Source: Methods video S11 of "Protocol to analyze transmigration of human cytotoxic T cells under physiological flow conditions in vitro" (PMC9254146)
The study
A protocol for filming human cytotoxic T cells (CTL, CD8+ T cells isolated from donor blood and rested overnight) as they meet a monolayer of human umbilical vein endothelial cells (HUVEC) in a plastic channel slide, and for scoring their behaviour by eye. HUVEC are made inflamed with TNFα (10 ng/mL, 16–20 h optimal for this assay).

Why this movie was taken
As a reference for CTL shapes without flow. Samples were prepared as for the flow assays, but CTL were added by exchanging the medium for CTL suspension, and no flow was applied. The CTL isolate is a mixture that includes naïve cells. Single panel, phase contrast, no fluorescent markers: the sheet of larger cells is the HUVEC monolayer, and the much smaller cells are CTL. In this contrast, CTL above the monolayer look bright, and CTL beneath it look homogeneously dark. Recorded from about 10 min after CTL addition; frame interval, total duration, magnification and scale are not given, and no clock or scale bar is visible in the supplied frames.

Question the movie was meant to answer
Without flow, what shapes, contrast and movements do the CTL show on or under the inflamed endothelial monolayer, and how do these differ between cells?

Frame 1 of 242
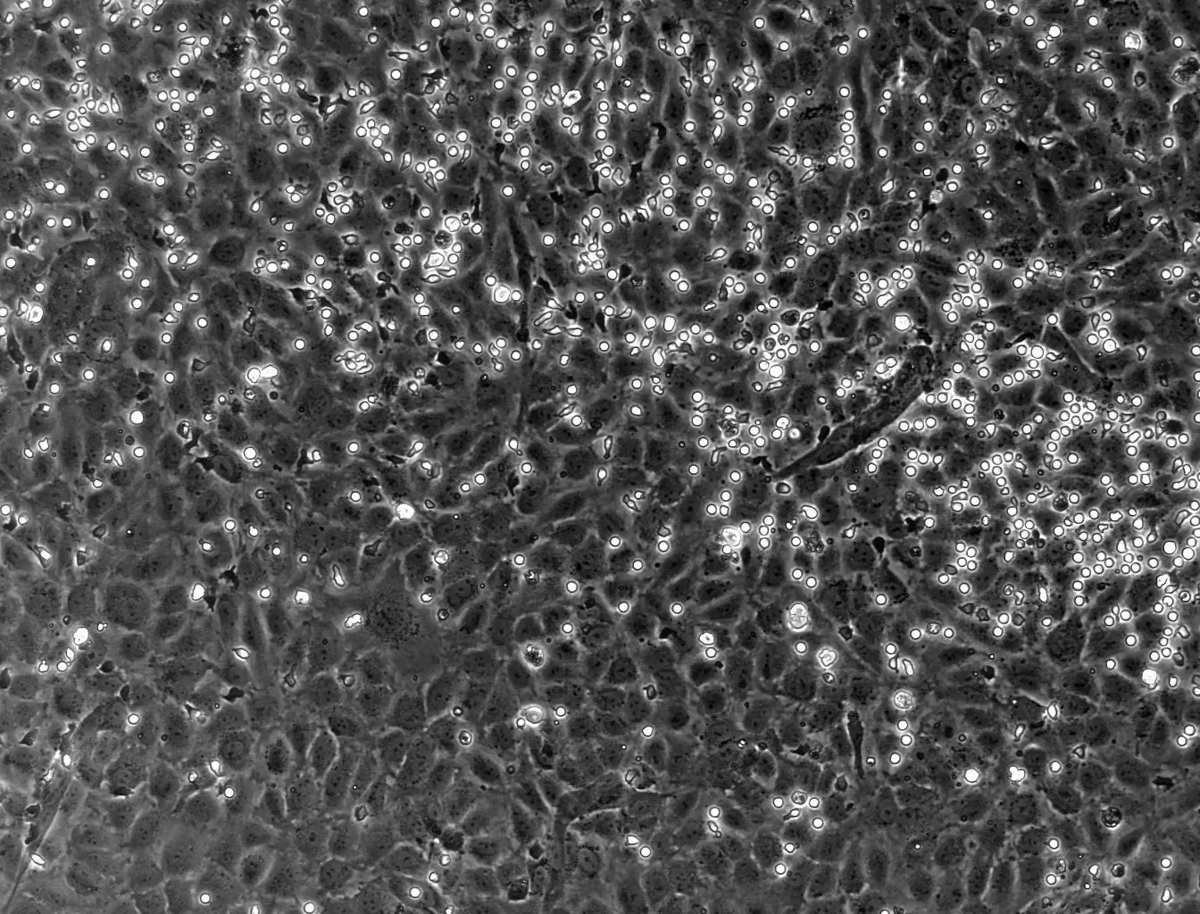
Human CD8+ T cells (CTL) have settled onto a confluent sheet of HUVEC, the endothelium that normally decides which lymphocytes leave the blood. TNFα is known from other work to make endothelium display E-selectin, ICAM-1, VCAM-1 and surface-bound chemokines. Chemokine receptor signalling then activates T-cell integrins such as LFA-1 and VLA-4, and the T cell stops, polarizes, crawls and may squeeze through, usually at a junction. Without flow, gravity alone delivers the cells, so neither selectin capture nor shear resistance filters them, and unresponsive cells can stay. The movie asks which shapes and movements each CTL then adopts.

About 10 min after addition, the CTL are already in different states. Most are round and bright, resting above the endothelium with little spreading; many are probably naïve cells or cells not yet activated by chemokine, though a still cannot separate loose contact from firm adhesion. Others are bright but elongated or angular, as expected of adherent cells that have polarized to crawl. A minority are small, homogeneously dark and irregular, often lying along endothelial borders, which fits CTL already beneath the monolayer. The HUVEC sheet looks largely continuous, with cobblestone cells and a few long, dark spindle-shaped ones, so these dark CTL probably crossed it rather than entering large gaps.

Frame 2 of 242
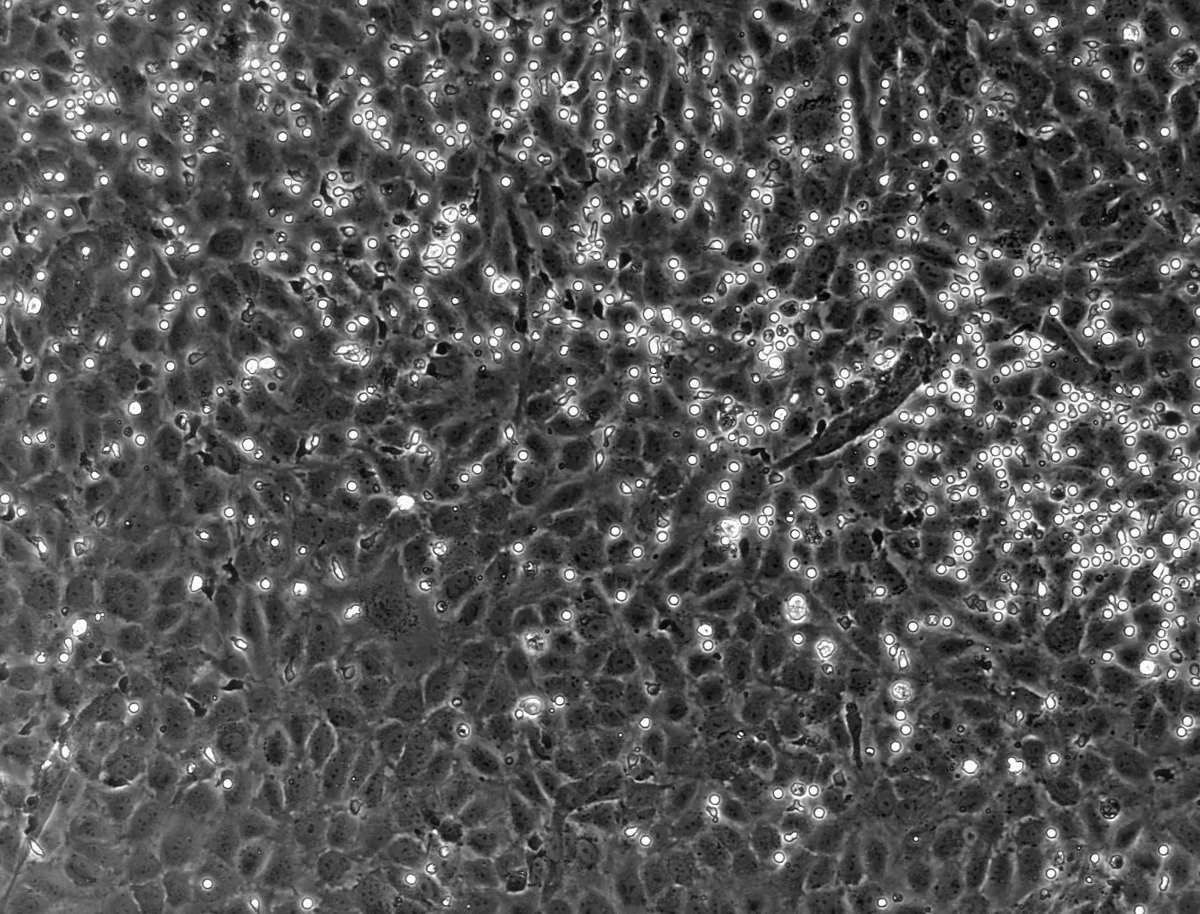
Two groups of CTL now separate by behaviour. Most round, bright CTL keep their shape and place on the endothelium once the slight shift of the whole field is discounted; even touching groups keep their spacing. With no shear to test or remove them, this shows only that they are not crawling, not that integrins hold them firmly.

The polarized bright CTL are the active ones: several have changed outline or position, elongating, bending or shortening, as expected of actin pushing the front while myosin pulls in the rear. Dark CTL, probably beneath the HUVEC, also alter their outlines, but several remain at the same borders, including those beside the long spindle-shaped cell. Near one dark CTL, a bright, textured cell has disappeared and a dark streak lies in its place. It may have slipped under the monolayer, but crawling away or detaching are equally possible from two frames. The endothelial sheet shows no new opening.

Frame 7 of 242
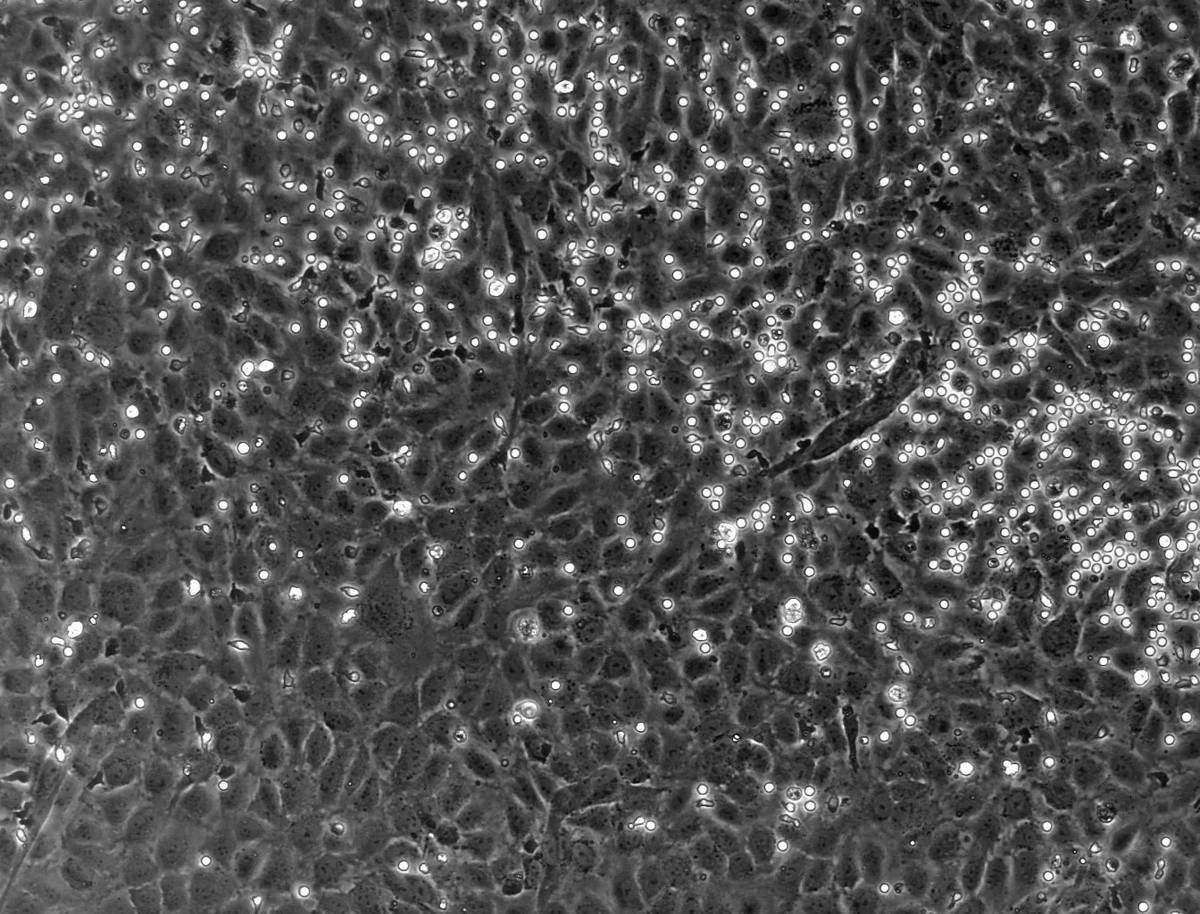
One CTL now changes state in view, as expected of a cell slipping beneath the endothelium. Above the large spindle cell, a round bright CTL sits at a HUVEC border in frames 2 and 3. In frame 4 its bright body shrinks while a dark patch spreads beside it; by frame 5 the bright body is gone and a lobed dark one lies in its place, still dark at frame 7. In other cultures, T cells push protrusions through junctions and then crawl flattened below the cells (PMC5810271). Flattening above the sheet could also darken a cell, but the shrinking bright part beside a growing dark one favours crossing.

CTL already dark are motile. A dark body near the dense patch resolves into two that separate, and two others near the thin spindle cell's lower end creep toward each other around one HUVEC. Beside the large spindle cell two dark CTL remain distinct: one slides about two cell diameters along the flank, while the other pivots at the tapered end.

Round bright CTL above the sheet keep their shape but shift together, by up to about a cell diameter, so many are carried rather than anchored. The endothelium shows no lasting large gap.

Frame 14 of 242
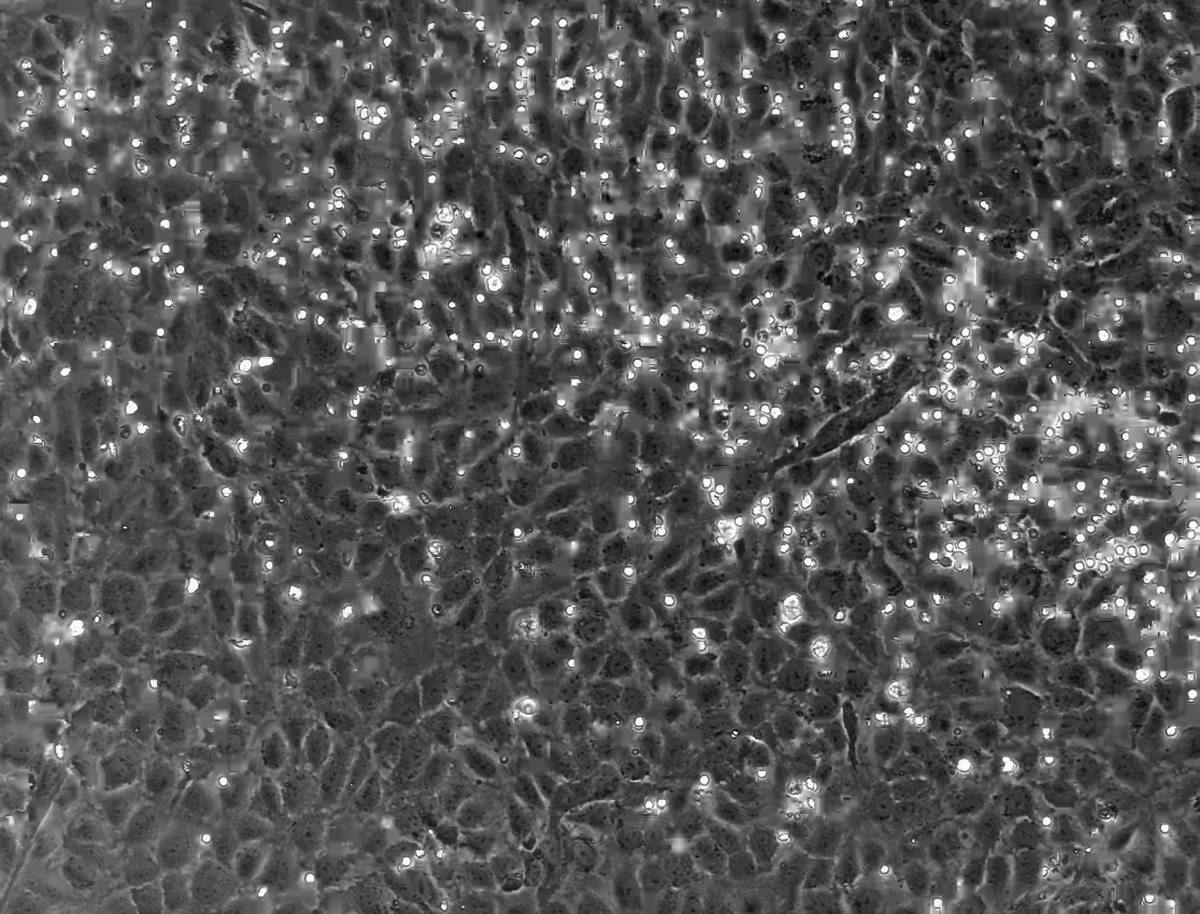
Two dark CTL, probably under the HUVEC, meet on the same path. Near the lower end of the thin spindle cell, a pair that had been creeping toward each other along one endothelial cell's edge touch around frame 8 and then lie as a single dark arch over that edge. They remain two cells, so the arch is a meeting on a narrow border track rather than one cell stretching and gathering. Near the tapered end of the large spindle cell, a dark CTL also keeps turning against the tip.

The CTL that turned dark above the spindle cell stays dark until about frame 8. A bright polarized CTL then moves over the place, so its later fate cannot be followed.

From about frame 11, many dark and polarized CTL dissolve into smears. These are blocky image-decoding faults, so their loss cannot be read as crossing, detachment or death, and bright patches there do not show dark CTL returning above the sheet. Where the endothelium is still legible, its cobblestone pattern is unchanged and no opening is evident.

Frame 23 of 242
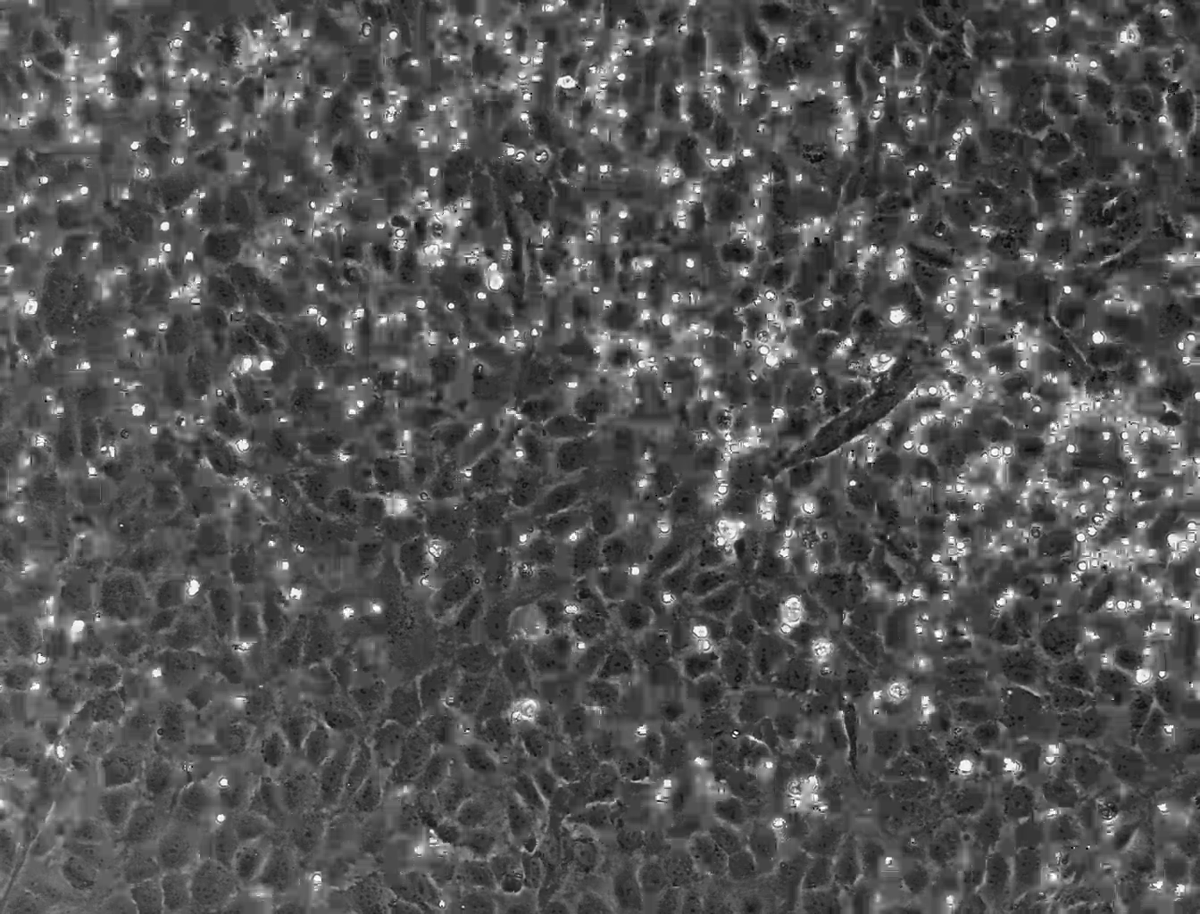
The interval shows no cell behaviour that can be traced with confidence. The polarized and dark CTL are probably still crawling and probing, since nothing was added that should stop them, but the block decoding faults have spread and now break up even many round CTL. Their apparent shrinking, squaring or fading is therefore not evidence of spreading, crossing or death.

The HUVEC are the most legible part of the system. Away from the dense CTL, their cobblestone borders persist without an evident new opening, and both dark spindle-shaped cells keep their outline and place. This fits a monolayer that has not retracted widely, although brief junctional gaps of CTL size would be missed.

Several large, textured bright cells also remain; they are much bigger than CTL and may be rounded or dying endothelial cells.

Round CTL that seem to hold still cannot be counted as firmly attached here, because a faulty decode can carry old image content forward.

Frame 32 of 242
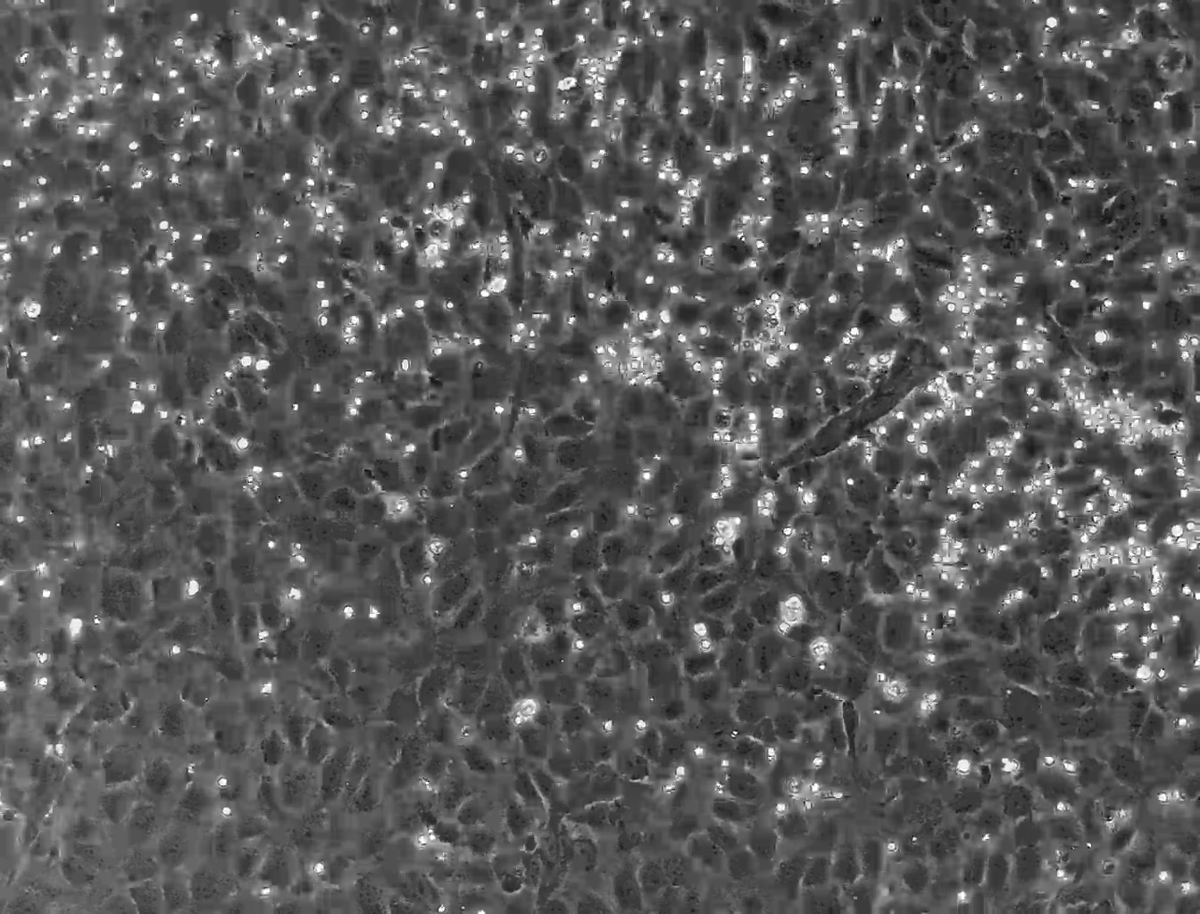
Some round, bright CTL above the endothelium may be drawing together. Near the centre of the monolayer, scattered CTL around a dark patch give way to a compact cluster that then persists. Crawling cells catching on one another, perhaps through LFA-1 and ICAM-1, could do this, as could passive settling into a dip. Block faults still distort the picture, so a delayed image update could also make the cluster seem to form.

In the dense patch, bright CTL line up in chains around darker areas about the size of HUVEC. This would fit cells collecting in the low ground along endothelial borders, where junctions also offer crossing sites, but the pattern alone does not show crossing.

One small, homogeneously dark cell beside the dense patch stays in place with little shape change, perhaps a CTL pausing beneath the sheet. The larger spindle-shaped cell and the legible cobblestone borders also persist, giving no sign of broad endothelial retraction. No bright CTL can be followed turning dark.

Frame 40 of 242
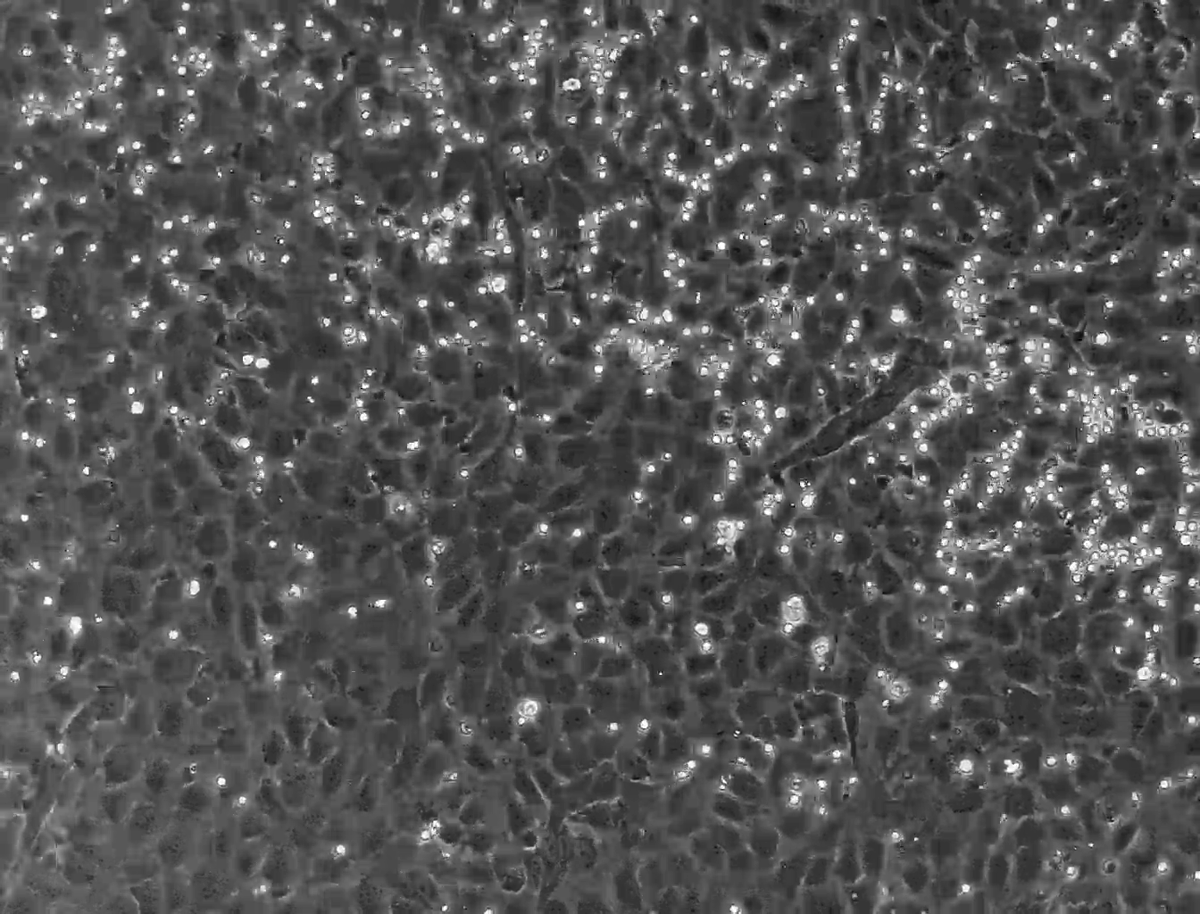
The round, bright CTL look increasingly organized by the endothelium beneath them. They still sit in chains around HUVEC-sized dark areas, a short row has become clearer in the upper monolayer, and the dense band beside the large spindle cell now resolves into separate round cells with gaps. Settling into the low ground at cell borders would produce this without flow, as would crawling toward junctions, but part of the sharpening is probably recovery from the decoding faults, so it does not prove migration. The central cluster persists, though less solid, while a looser group next to it has thinned; CTL contacts there may be reversible.

The small dark cell beside the dense patch fades late in the interval and bright cells occupy its place. It may have crawled off or been overlain, but its earlier stillness could also have been stale image content, so my "pausing" reading is weak. The spindle cell and cobblestone borders persist, and no crossing can be traced.

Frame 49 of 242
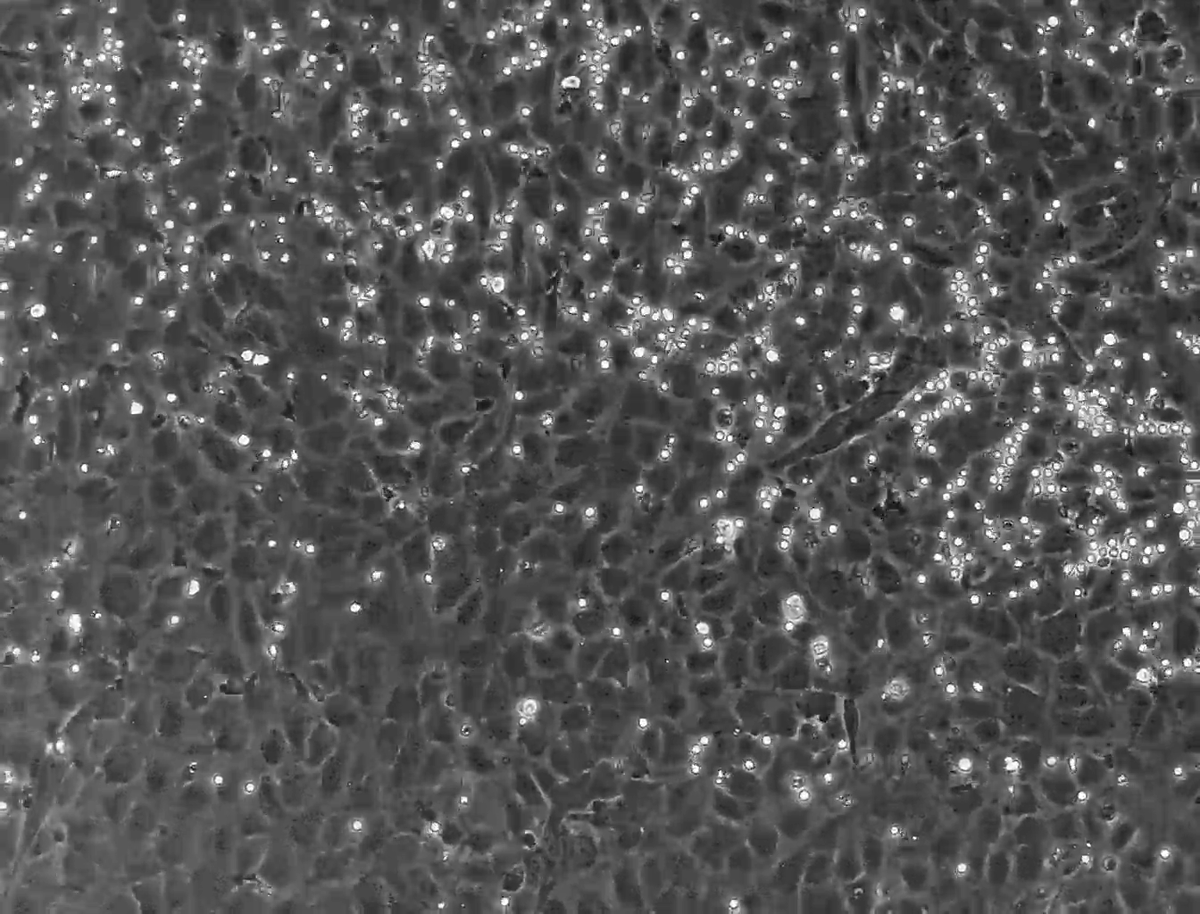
Dark CTL, probably beneath the endothelium, stretch, gather and begin to part. Between the tapered end of the large spindle cell and the dense CTL patch, a vague, textured profile gives way at about frame 42 to a thin dark streak along one HUVEC's edge. The streak widens, then breaks into lobed bodies by frames 46 to 48. Actin-driven extension along a narrow path and myosin contraction would produce the change of shape. At least two cells are involved: by frame 48 a smaller dark body has left the upper end of the group and lies along the border leading back toward the spindle cell. The vague profile could have been a cell partly above the sheet, but residual decoding faults leave a crossing unproven.

The central group of bright CTL now resolves into separate round cells with visible gaps. My frame 32 reading of cells drawing into a compact cluster was therefore probably too strong, since blurred decoding can merge neighbours. Most bright CTL remain round, and the chains around HUVEC-sized areas persist, which still suits settling along borders. Both spindle cells and the cobblestone sheet stay intact.

